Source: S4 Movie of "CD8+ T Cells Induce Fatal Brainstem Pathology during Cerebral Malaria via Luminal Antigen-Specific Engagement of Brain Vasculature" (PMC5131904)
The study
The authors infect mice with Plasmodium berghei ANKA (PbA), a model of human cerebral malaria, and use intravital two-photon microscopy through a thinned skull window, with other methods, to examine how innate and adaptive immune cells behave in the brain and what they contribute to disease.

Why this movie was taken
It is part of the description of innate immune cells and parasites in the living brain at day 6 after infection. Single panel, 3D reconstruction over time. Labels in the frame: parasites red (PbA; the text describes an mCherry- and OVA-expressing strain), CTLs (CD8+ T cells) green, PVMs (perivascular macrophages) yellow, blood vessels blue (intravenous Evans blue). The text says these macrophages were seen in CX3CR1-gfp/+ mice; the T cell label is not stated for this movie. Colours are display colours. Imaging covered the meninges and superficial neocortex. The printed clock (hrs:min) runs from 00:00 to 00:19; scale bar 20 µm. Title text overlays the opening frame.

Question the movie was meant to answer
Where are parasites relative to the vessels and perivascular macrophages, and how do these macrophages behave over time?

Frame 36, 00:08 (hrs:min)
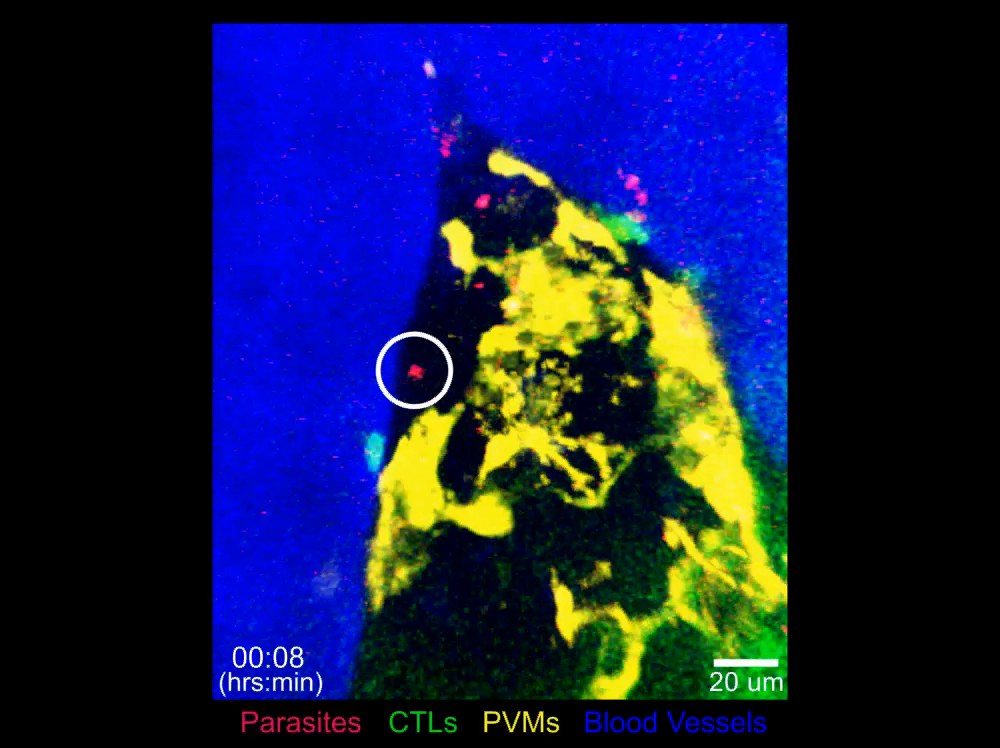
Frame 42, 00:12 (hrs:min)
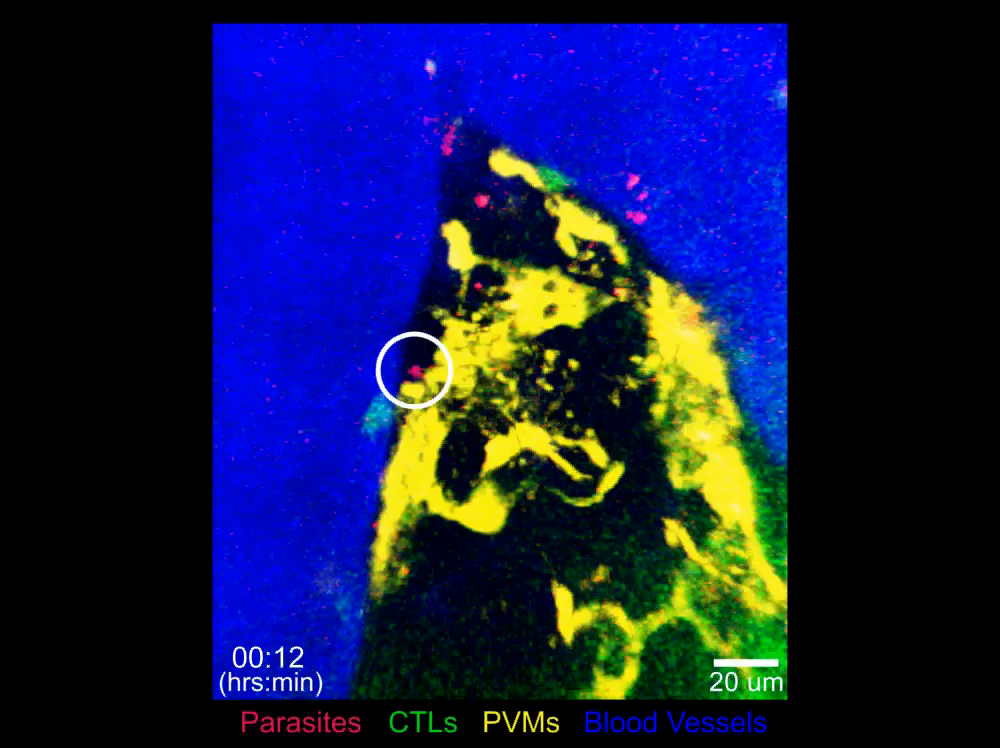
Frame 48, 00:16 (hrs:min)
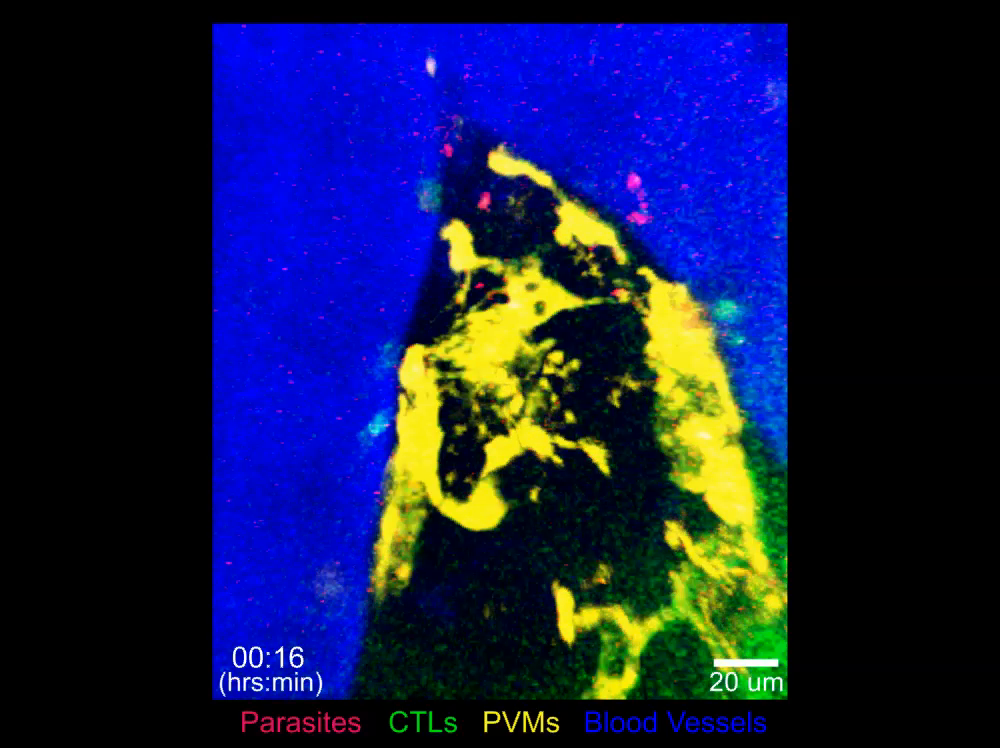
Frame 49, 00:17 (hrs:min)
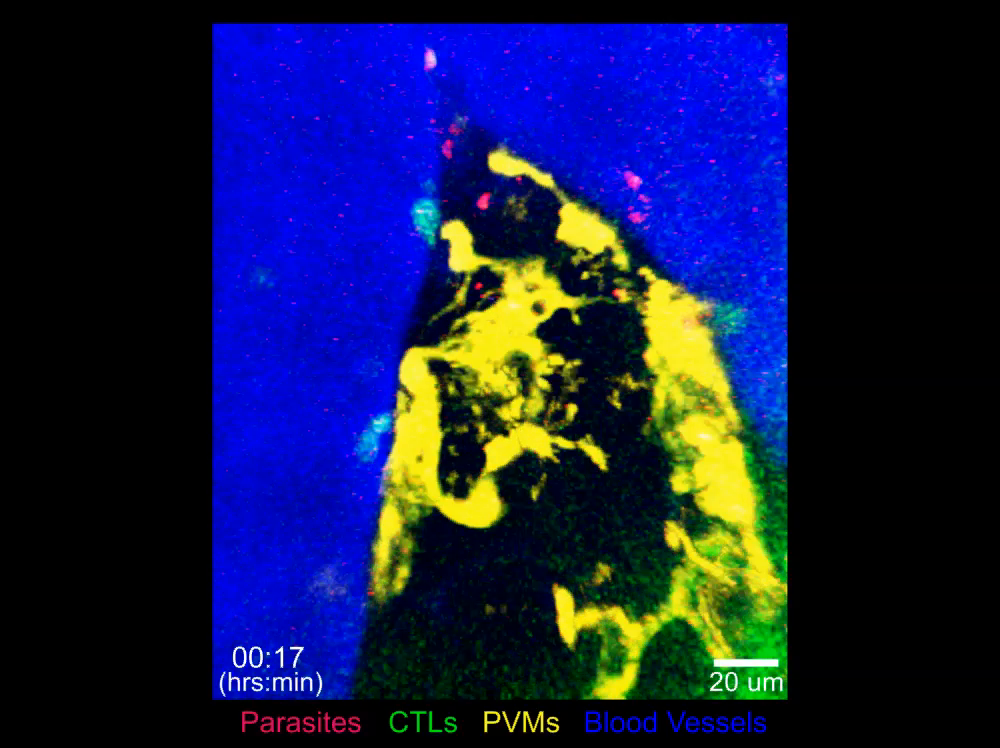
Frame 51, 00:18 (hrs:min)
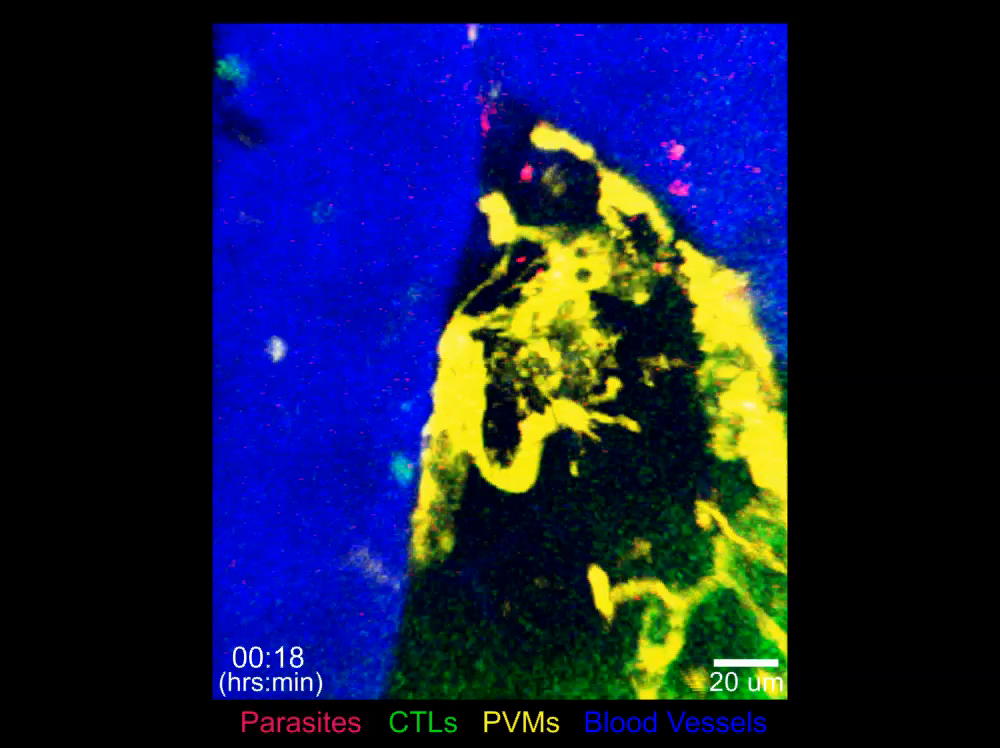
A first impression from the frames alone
Two resident macrophages ignore, probe, then converge on and cover one perivascular parasite. Seen: the spot stays put for about 10 min. One cell probes and withdraws near 00:07, both cells extend from about 00:10, the spot is cupped by 00:13, and no separate parasite signal emerges after 00:14. Inference: a delayed, directed capture by cells that keep their territories. The lag suggests a cue that arose or was sensed late, such as parasite rupture, or contact after failed sampling. Closure and digestion are not proven.

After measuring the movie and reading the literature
Brain macrophages reach one parasite after ten minutes
In one movie of an infected mouse brain, two macrophages left one motionless malaria parasite cluster uncovered for about ten minutes and then advanced on it together and overlapped it, in the same minute that other macrophage areas on that side of the field also changed shape; whether it was swallowed, and what set off the move, was not tested.

This rests on one covered parasite in one movie. Whether it was enclosed, and what triggered the advance, could not be tested: z-planes and further parasites are not available.

What is seen. The circled parasite cluster sits, nearly motionless, in the dark strip beside a large vessel. For nine minutes the nearest macrophage edges stay 13-18 um away, except for one approach by the lower cell to 7.6 um at 7 min, withdrawn by 8 min. From 10 min both cells advance; at 13 min they touch the spot and from 14 min yellow covers nearly all of it. The first reader's lag, probe and convergence are correct. The caption already states the central event, two macrophages simultaneously enveloping a parasite cluster.

Is the advance aimed at the parasite? At empty dark sites equally far from macrophages, 0 of 16 were covered, and 0 of 5 when distance to the vessel was matched too; the parasite site reached 0.87. That supports direction, but it is a single advance and the matched sites are few. Against it, two other red spots nearer to macrophages stayed uncovered; one is small and the other may not be fully outside the vessel.

What needs correcting. The parasite does not vanish at 14 min. Yellow saturates red, yet a blue part of the parasite's colour persists at the same site at 14-16 min (95, control p99 78). At 17-19 min it is no longer above controls. This fits enclosure, or a parasite lying above or below the cell. Digestion is not shown.

The advance is also not confined to two cells. Between 9 and 10 min the central, upper and lower-left regions change abruptly while right and bottom do not. The change is patchy: 18 of 60 tiles have their largest change then, but only 8 of 30 left tiles exceed z = 3, against 0 of 20 on the right. Registration is unchanged, so drift is unlikely. A regional trigger remains possible. A CTL reaches the adjacent wall at 7-8 min and moves with the advancing tip, but this is one coincidence, and a second CTL near another macrophage drew no visible response.

Other sources. S3 shows luminal monocytes, Fig 2B the same event type as S3, and Fig 3 T cells and vessels. A review describes perivascular engulfment and says sensing is unclear. What remains new is small: the timing, the shared minute of change and the residue, each from one event. The paper's 'rapidly acquired' does not convey the lag.

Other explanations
(1) Regional trigger reshapes left-side macrophages and the parasite lies in the path along the wall. For: 18 of 60 tiles have their largest change at 9-10 min; the lower cell ends as a column along the wall. Against: 22 of 30 left tiles do not exceed z = 3; 0 of 5 matched wall-side sites covered. About 0.3.
(2) CTL-linked trigger, a subtype of 1. For: CTL area at the left wall 12-18 um2 at 0-6 min, 38 at 7 min (the probe), 89 at 8, 123 at 10; its centroid moves about 15 um upward from 10 to 12 min with the tip. Against: 1 coincidence; CTL present at 9 min (46 um2) without advance, and it moved back down by 18-19 min while coverage stayed; a second CTL beside the upper-left macrophage at 16-17 min drew no visible response. About 0.1.
(3) Random search that finally touches the parasite. For: an earlier withdrawn probe. Against: both cells advance in the same minute; 0 of 16 empty matched sites reached. About 0.1.
(4) Focus shift or dropped time. Against; CTL steps ordinary. About 0.05.
(5) Overlap in depth without engulfment: not excluded; compatible with the residue. About 0.45, overlapping the others.

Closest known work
Nearest opened: PMC5131904 (source, passages read). Same: this very event, two macrophages simultaneously enveloping a parasite cluster. Left as new: the timing (about 10 min lag, one withdrawn probe), the patchy regional change in the same minute, and the blue residue at 14-16 min; it calls acquisition 'rapid'.
PMC11072469 (review, passages read): perivascular engulfment of PbA, processes surveying the abluminal wall, macrophage-CD8 T cell niche; says sensing is unclear; no timing.
PMC4643016 (passages read): T cells contact CX3CR1-GFP cells in ECM; no parasite capture in those passages.
PMC4256476 (passages read): extravascular CD11b+ macrophages and crawling CD8 T cells in ECM; no capture in those passages.
PMC13171100 (passages read): synchronised calcium rises between meningeal macrophages; calcium, not shape, no parasite.
PMC5595162 (passages read): meningeal imaging methods including P. berghei T cells; no macrophage capture there.
Not read: Qin 2021, PMC8026342 (not in open collection; known only via the review); Uderhardt 2019 cloaking (citation in search output), a lead for simultaneous extension.

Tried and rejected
Measurements against my reading: two other red spots closer to macrophages stayed uncovered, although the larger one (481,201) has intermediate blue around it (74; dark 34, vessel about 217), so its extravascular position is uncertain, and (479,285) is small. The step is patchy, z > 3 in 8 of 30 left tiles, weaker than the region averages suggested. The residue at 17-19 min is not above control p99. 3 of 37 sites 5-10 um from macrophages were partly covered without a selected parasite; the highest, at about (477,314), reached 0.5. The CTL was present at 9 min without advance.
Rejected: drift (0-4 px to frame 49); splices or duplicates; disappearance of the parasite at 14 min. The local-contrast null in a check appears contaminated by edges and is replaced by a check. The pixel-level coverage figures in a check are one patch and are replaced by the independent-site counts. Broad T cell mask picks up noise and text; only a check is used. Cell identity after 13 min cannot be tested.

